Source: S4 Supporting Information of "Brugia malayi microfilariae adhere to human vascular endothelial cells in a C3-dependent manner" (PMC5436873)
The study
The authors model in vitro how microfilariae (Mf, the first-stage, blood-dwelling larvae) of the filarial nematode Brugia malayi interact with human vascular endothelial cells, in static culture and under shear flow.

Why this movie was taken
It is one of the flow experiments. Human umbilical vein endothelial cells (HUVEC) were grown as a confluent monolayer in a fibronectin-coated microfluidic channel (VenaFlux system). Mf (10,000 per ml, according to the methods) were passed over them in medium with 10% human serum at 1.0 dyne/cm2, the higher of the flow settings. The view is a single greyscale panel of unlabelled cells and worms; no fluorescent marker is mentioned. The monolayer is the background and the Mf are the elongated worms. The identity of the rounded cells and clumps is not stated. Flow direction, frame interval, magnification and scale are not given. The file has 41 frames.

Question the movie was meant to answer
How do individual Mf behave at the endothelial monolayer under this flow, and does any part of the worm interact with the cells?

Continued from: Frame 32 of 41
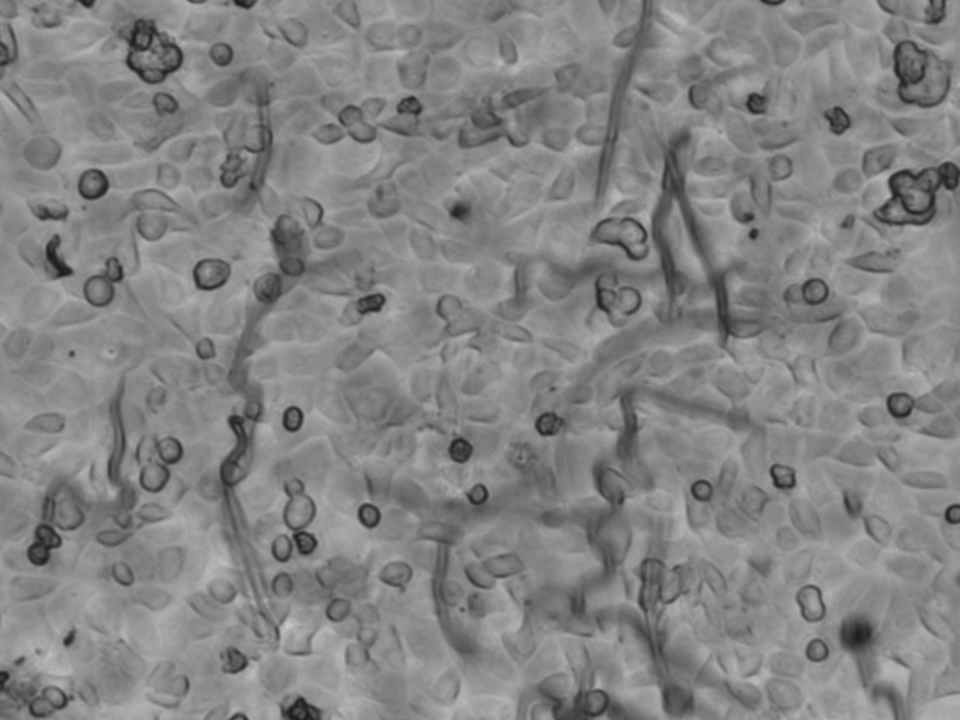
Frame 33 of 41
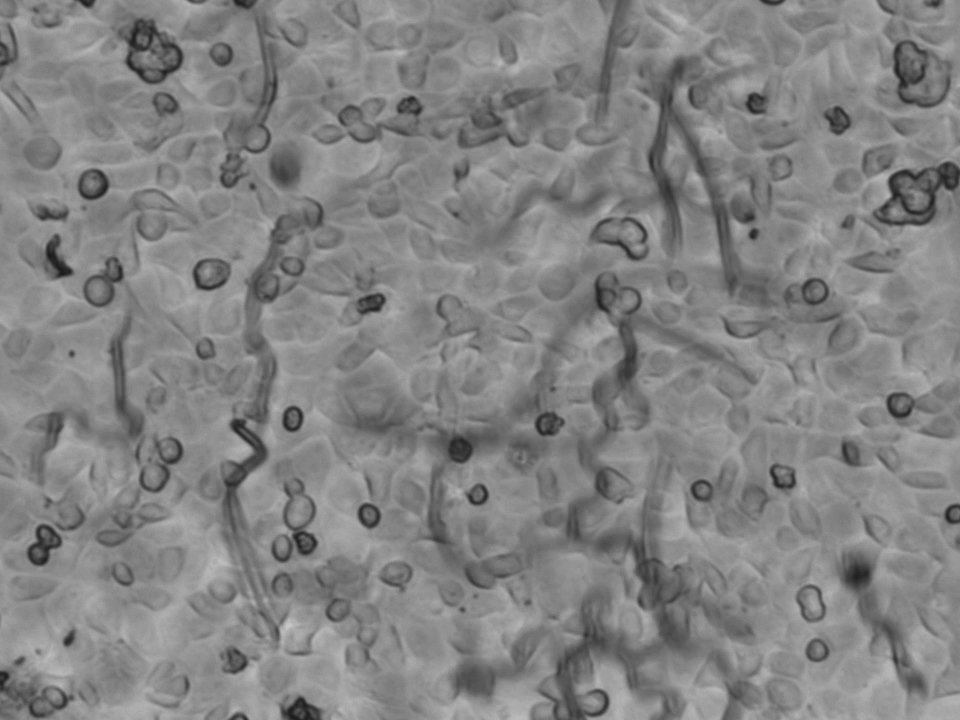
The held microfilaria keeps both ends in place while the body between them buckles. The straight stretch and the end beside the flat cell hardly move, whereas neighbouring larvae advance by roughly a quarter of a body length. Downstream, the S-shaped curl sharpens into a zigzag: the middle swings sideways while the tip stays where it has been for many frames. Drag on a passive, free end should pull it straight, so the tip is probably attached as well, and the slack between the two contacts is thrown into folds by body-wall muscle, by drag, or by both.

A sinuous larva that overlapped this region slides clear at about the pace of its neighbours without displacing the held body. Part of the curl I described at frame 32 may therefore have been its rear.

The paired bodies travel on, still meeting at their leading point, so their worm-to-worm association persists without stopping them.

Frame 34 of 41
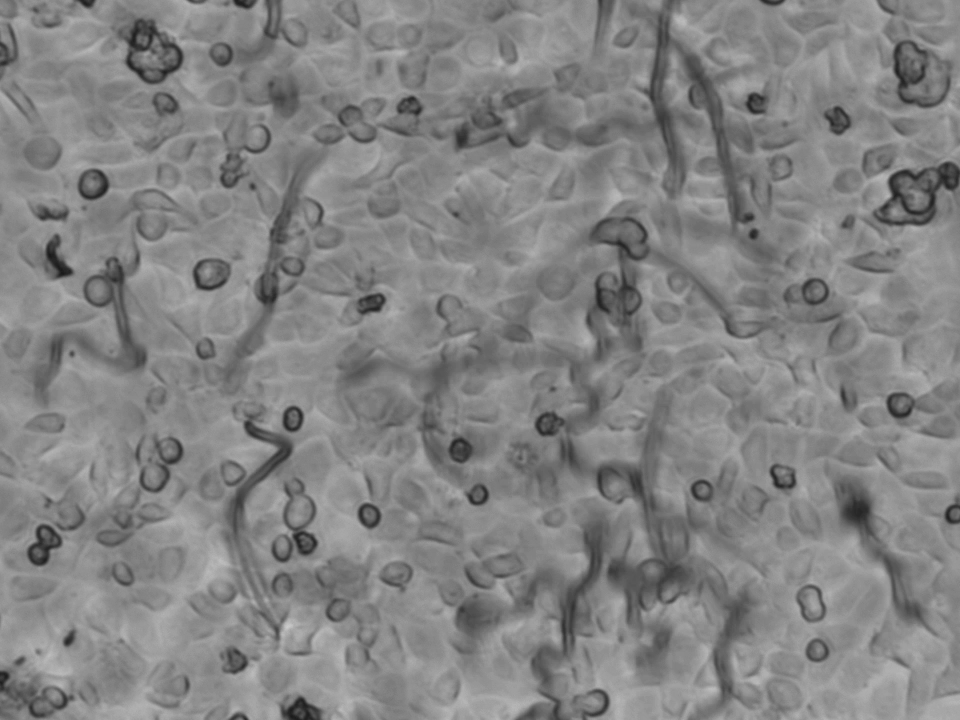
The held microfilaria is still restrained at both ends while its middle bends. The straight stretch and the end beside the flat cell have barely moved, but the tight zigzag opens: the kink nearest the straight stretch becomes a gentle curve and the middle swings further sideways by about a tenth of a body length, while the tip stays within a few hundredths of a body length of its long-standing place. Neighbours again advance by about a quarter of a length. The sinuous larva pulls clear, leaving one continuous outline from the upstream end to the tip, so the zigzag did belong to the held worm.

Drag may be redistributing the slack, but it would not readily push the middle sideways, so body-wall muscle probably contributes. Side-to-side bending between two stationary ends is what a larva attached near both would show.

Nearby, a sharply folded larva travels at the general pace, so bending alone does not stop a worm. The pair leaves still joined, and the trailing tangle passes over resting cells without moving them.

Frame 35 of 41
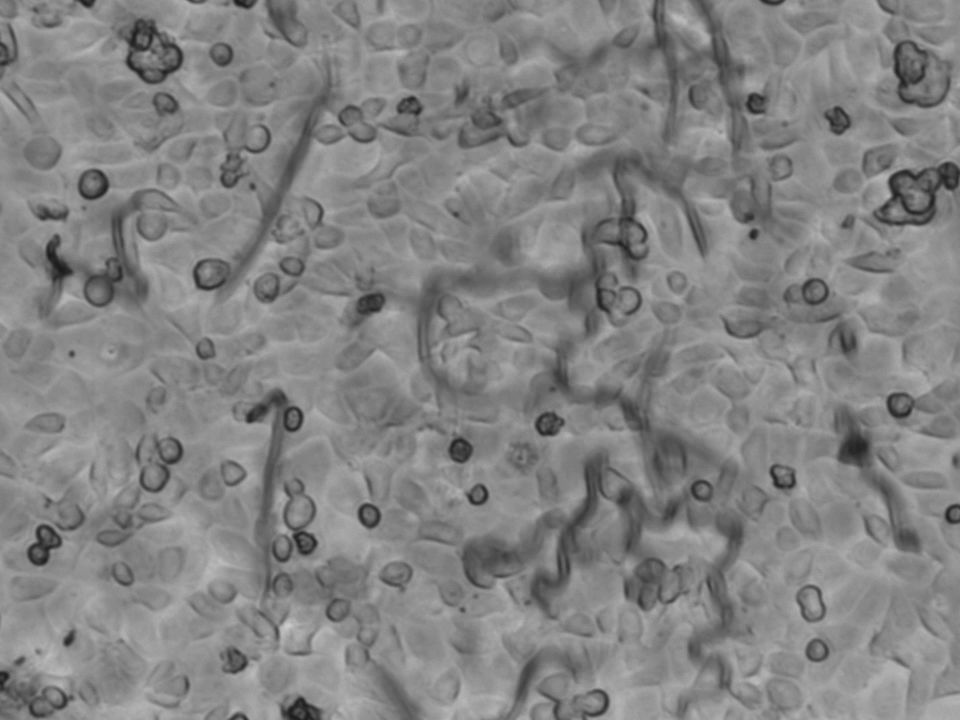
The held microfilaria is being swept round its downstream tip, which still grips. The zigzag has straightened: the middle swings back into line with the stream, and a single sharp bend now lies just downstream of the tip, leaving the last part of the body hooked back against the flow. The tip itself has hardly moved while the body overshot it. Drag would carry a free tip downstream and open such a hook, so local attachment at the tip, by the small flat cell, is now the best-supported contact in the movie. Muscle may help to shape the bend.

The formerly straight upstream stretch has itself pivoted, which argues against adhesion along its length. Near the larger flat cell the body becomes faint. Its total length still reaches about the former place, so the upstream end may be holding, but a small slip there is possible and would supply the length that has gone past the tip.

Neighbours and the tangle advance as before, so flow has not slackened, and resting cells beneath the tangle stay put.

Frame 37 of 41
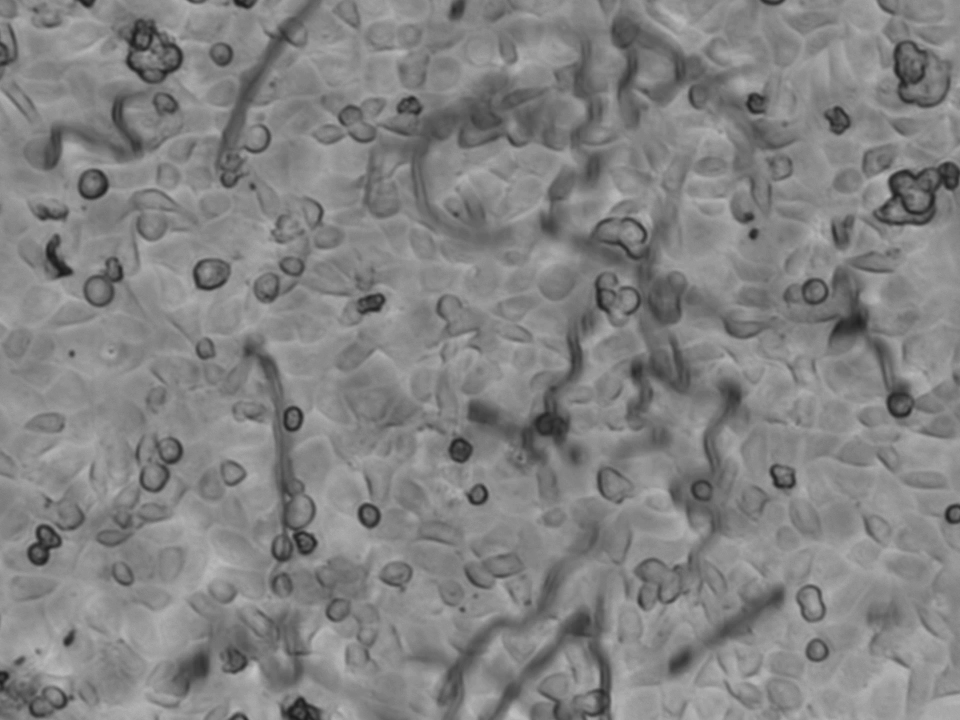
The held microfilaria loses its downstream grip over these two steps. First the sharp bend moves on and the upstream end slips downstream from beside the flat cell, while the hooked tip moves only a little, so body is fed round the bend past a tip that is still held. Then the tip itself leaves the small flat cell and jumps by about a quarter of a body length, nearly the full pace of the flow, and most of the hook opens. The bend advances at only about a third of its neighbours' pace in each step, so the worm as a whole is still restrained.

The remaining drag on it is toward the rear: the upstream end slips by less than a tenth of a body length in the first step and hardly at all in the second, and the body has swung sideways along rounded cells. That part may be weakly attached or caught among those cells. The tip was probably peeled off as more of the body came to pull on it from downstream, though active bending could have broken the contact.

Neighbours and the rebending tangle keep travelling, and resting cells beneath them remain in place, so no visible surge in flow is needed for the release.

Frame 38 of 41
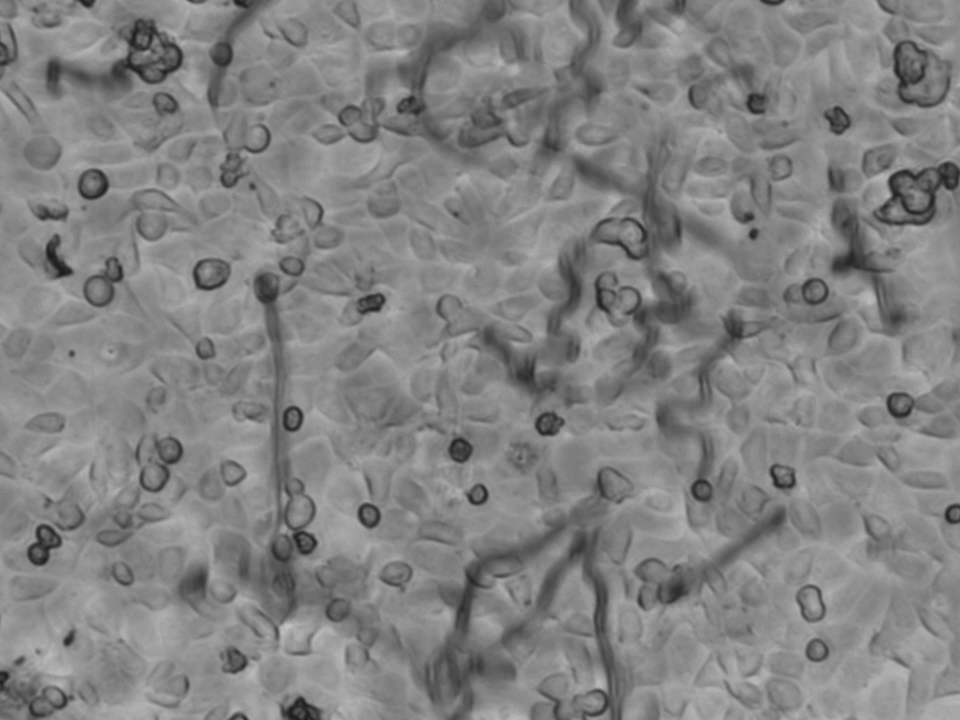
The microfilaria that had resisted the flow now lets go altogether and moves off lying nearly straight. Its leading end advances by more than a quarter of a body length, about the pace of its neighbours, and the last of its hook is gone. Only a small hook was left to open, and a rear still in its former place would make the worm longer than it has been in any earlier frame, so the rear must also have moved downstream. The upstream part that restrained it in the previous frame has therefore given way as well: the downstream tip released first, and the rest followed.

A newly arriving folded larva, with two dark suspended cells beside it, reaches the worm's rear just as this happens and hides it. It could have nudged the rear free, but the tip had already released before they overlapped.

Other larvae travel on at their usual pace, including a sinuous one whose deep sideways wave moves with it, and the resting cells stay in place.

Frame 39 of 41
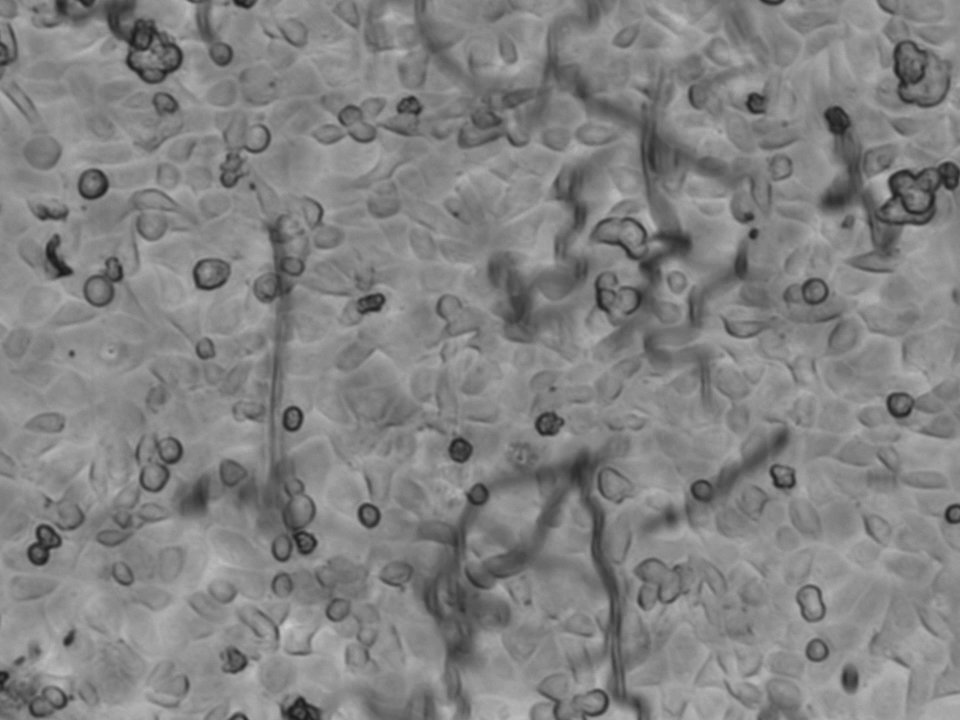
The released microfilaria is now sliding downstream along its whole length. Its leading end advances at about two-thirds of the neighbours' pace, and the body moves out from among the rounded cells where its rear had lain, staying nearly straight at about the same length. The lag fits slow fluid near the endothelium or a last weak contact. The hold was therefore reversible, although what made it remains unknown.

The folded larva and its suspended cells travel faster and now overlie the worm's rear, so I cannot see whether that end still brushes the monolayer. They overtake without stopping, so the freed worm is not snagging them strongly.

Other larvae advance much as before, so no visible surge pulled the worm free. In the tangle, three bodies now converge at a leading point and travel together, consistent with worm-to-worm entanglement, while the resting cells they cross stay put.

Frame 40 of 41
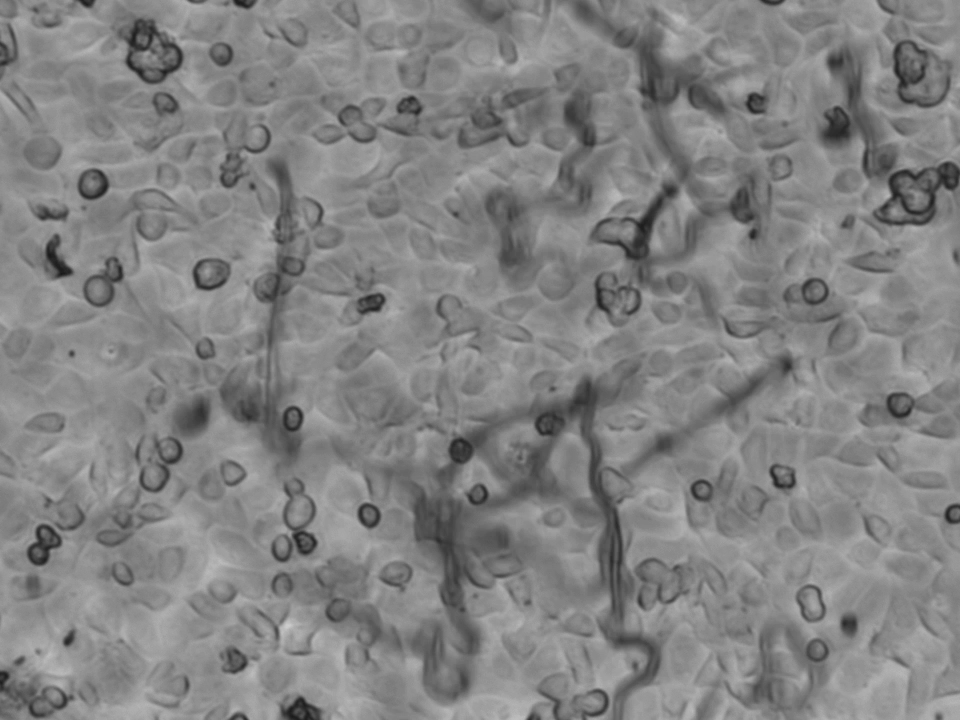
The microfilaria that had resisted the flow keeps sliding downstream, confirming that its hold has gone. It stays nearly straight and its length changes little, while its leading end again advances at about three-quarters of its neighbours' pace. A small suspended cell elsewhere moves about as slowly, so slower fluid near the endothelium is enough to explain the remaining lag. The last weak contact I allowed at frame 39 is therefore not needed, though not excluded. The overtaking folded larva still covers the rear. The slightly bent leading end may be lifting away from the cells.

In the upstream-to-downstream tangle ahead, a larva opens its sharp elbow, and the stretch behind it comes into focus over a resting rounded cell, advancing less than nearby bodies. It may be brushing or catching on that cell, but active bending could do the same, and one step cannot show attachment. The cell itself does not move.

The three converging larvae travel on still joined at their leading point, so worm-to-worm association outlasts this release.

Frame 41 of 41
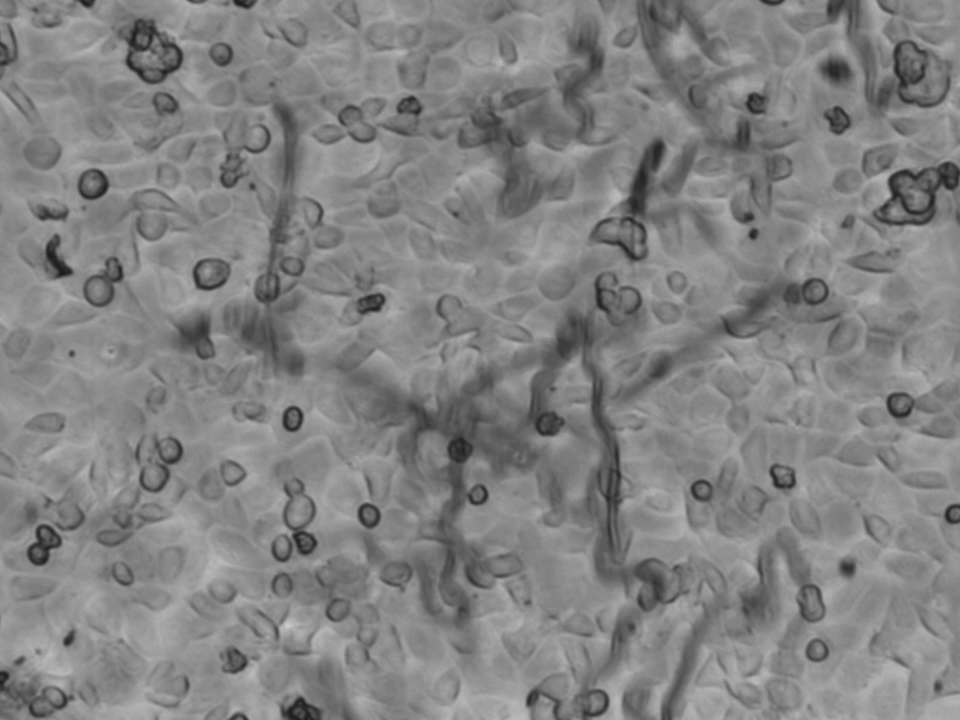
The released microfilaria keeps drifting downstream with no sign of catching again. Its leading end advances and its length stays about the same, at a pace close to that of a slow suspended cell and only a little behind its faster neighbours. That end remains slightly bent, by muscle or uneven drag.

The larva that might have caught on a resting rounded cell has now mostly slid off it. Its sharply focused stretch still moves at only a little over half the faster neighbours' pace, so it probably brushed the cell or runs in slow near-wall fluid, but it is not held, and the cell stays put. In the converging group, two leading ends now lie side by side rather than at one point, so they may be loosening, though they travel together.

Over the whole movie, flow carries nearly all larvae past the endothelium. One was caught first toward its upstream end, then kept its downstream tip at one small flat cell for about 20 frames while its body bent and finally swung past that tip. The tip released first and the rest followed. Which end is the head, and which surface or molecules held it, cannot be identified here.

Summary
Flow over cultured endothelium pits fluid drag against any grip a microfilaria can form, while body-wall muscle bends the worm. Times are frame numbers, because the interval is not given. Throughout, most larvae travel downstream with the fluid, by about a quarter of a body length per frame, many rebending as they go, and some cross or entangle into groups that move together (frames 8 to 15, 32 to 41). The monolayer and most resting rounded cells stay in place.

One larva behaves differently. Its upstream end stops over the monolayer at about frames 12 to 13, and its folded body is drawn out along the stream until its downstream tip also stops, at frame 15, by a small flat cell. From then until about frame 35 the tip stays within less than a tenth of a body length, while the upstream end sways and creeps only slowly and neighbours slide over or snag on the worm. At first the body lies straight; from about frame 29 it kinks, zigzags and swings sideways between the two ends. At frames 35 to 36 it is swept round and past its tip, leaving the tip hooked back against the flow. The tip releases by frame 37, the rest lets go by frame 38, and the worm drifts away almost straight, slightly slower than its faster neighbours. The flow shows no visible surge.

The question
The movie answers this partly. Most larvae pass over the endothelium without detectable arrest; only one site in the field holds a worm. That worm resists flow for more than 20 frames and then lets go, so a reversible, local hold is possible at this shear, and the ends of the worm are the parts that stay put. Frames 12 to 15 best support an upstream contact, and frames 29 to 36 a contact at the downstream tip, because the body buckles and then swings past a tip that does not move. Between those times both ends probably help. The movie does not show which end is the head, or whether endothelium or the coated channel gripped it; the small flat cell at the tip is not visibly dragged. One worm cannot give a frequency, although a companion movie at the same shear (S3) shows two larvae rebending in place while others flow past.

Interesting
1. Larvae stay crossed or joined while travelling (frames 13 to 15, 32 to 40). Entanglement or surface stickiness could make groups that lodge in small vessels. I am fairly confident of shared travel, but not of adhesion. Varying worm density and serum, and comparing live with immobilised larvae, would test it.

2. The held worm rebends between its contacts before they fail (frames 29 to 37). Muscle might help break, or renew, a weak contact, but drag peeling the tip as the body swung past it could do the same; with one animal, confidence is low. Paralysed larvae in the same flow should show whether holding or release needs movement. *B. malayi* microfilariae are known to be sheathed, so sheath labelling and exsheathed larvae could test whether the sheath grips, and a head marker would show which end holds.

3. A held worm seems to delay a passing one (frames 27 to 32), so one attached larva might help retain others. Confidence is moderate for a temporary snag and low for its importance. Tracking worm speed with distance from held worms, at measured heights above the endothelium, would separate snagging from slow near-wall flow.

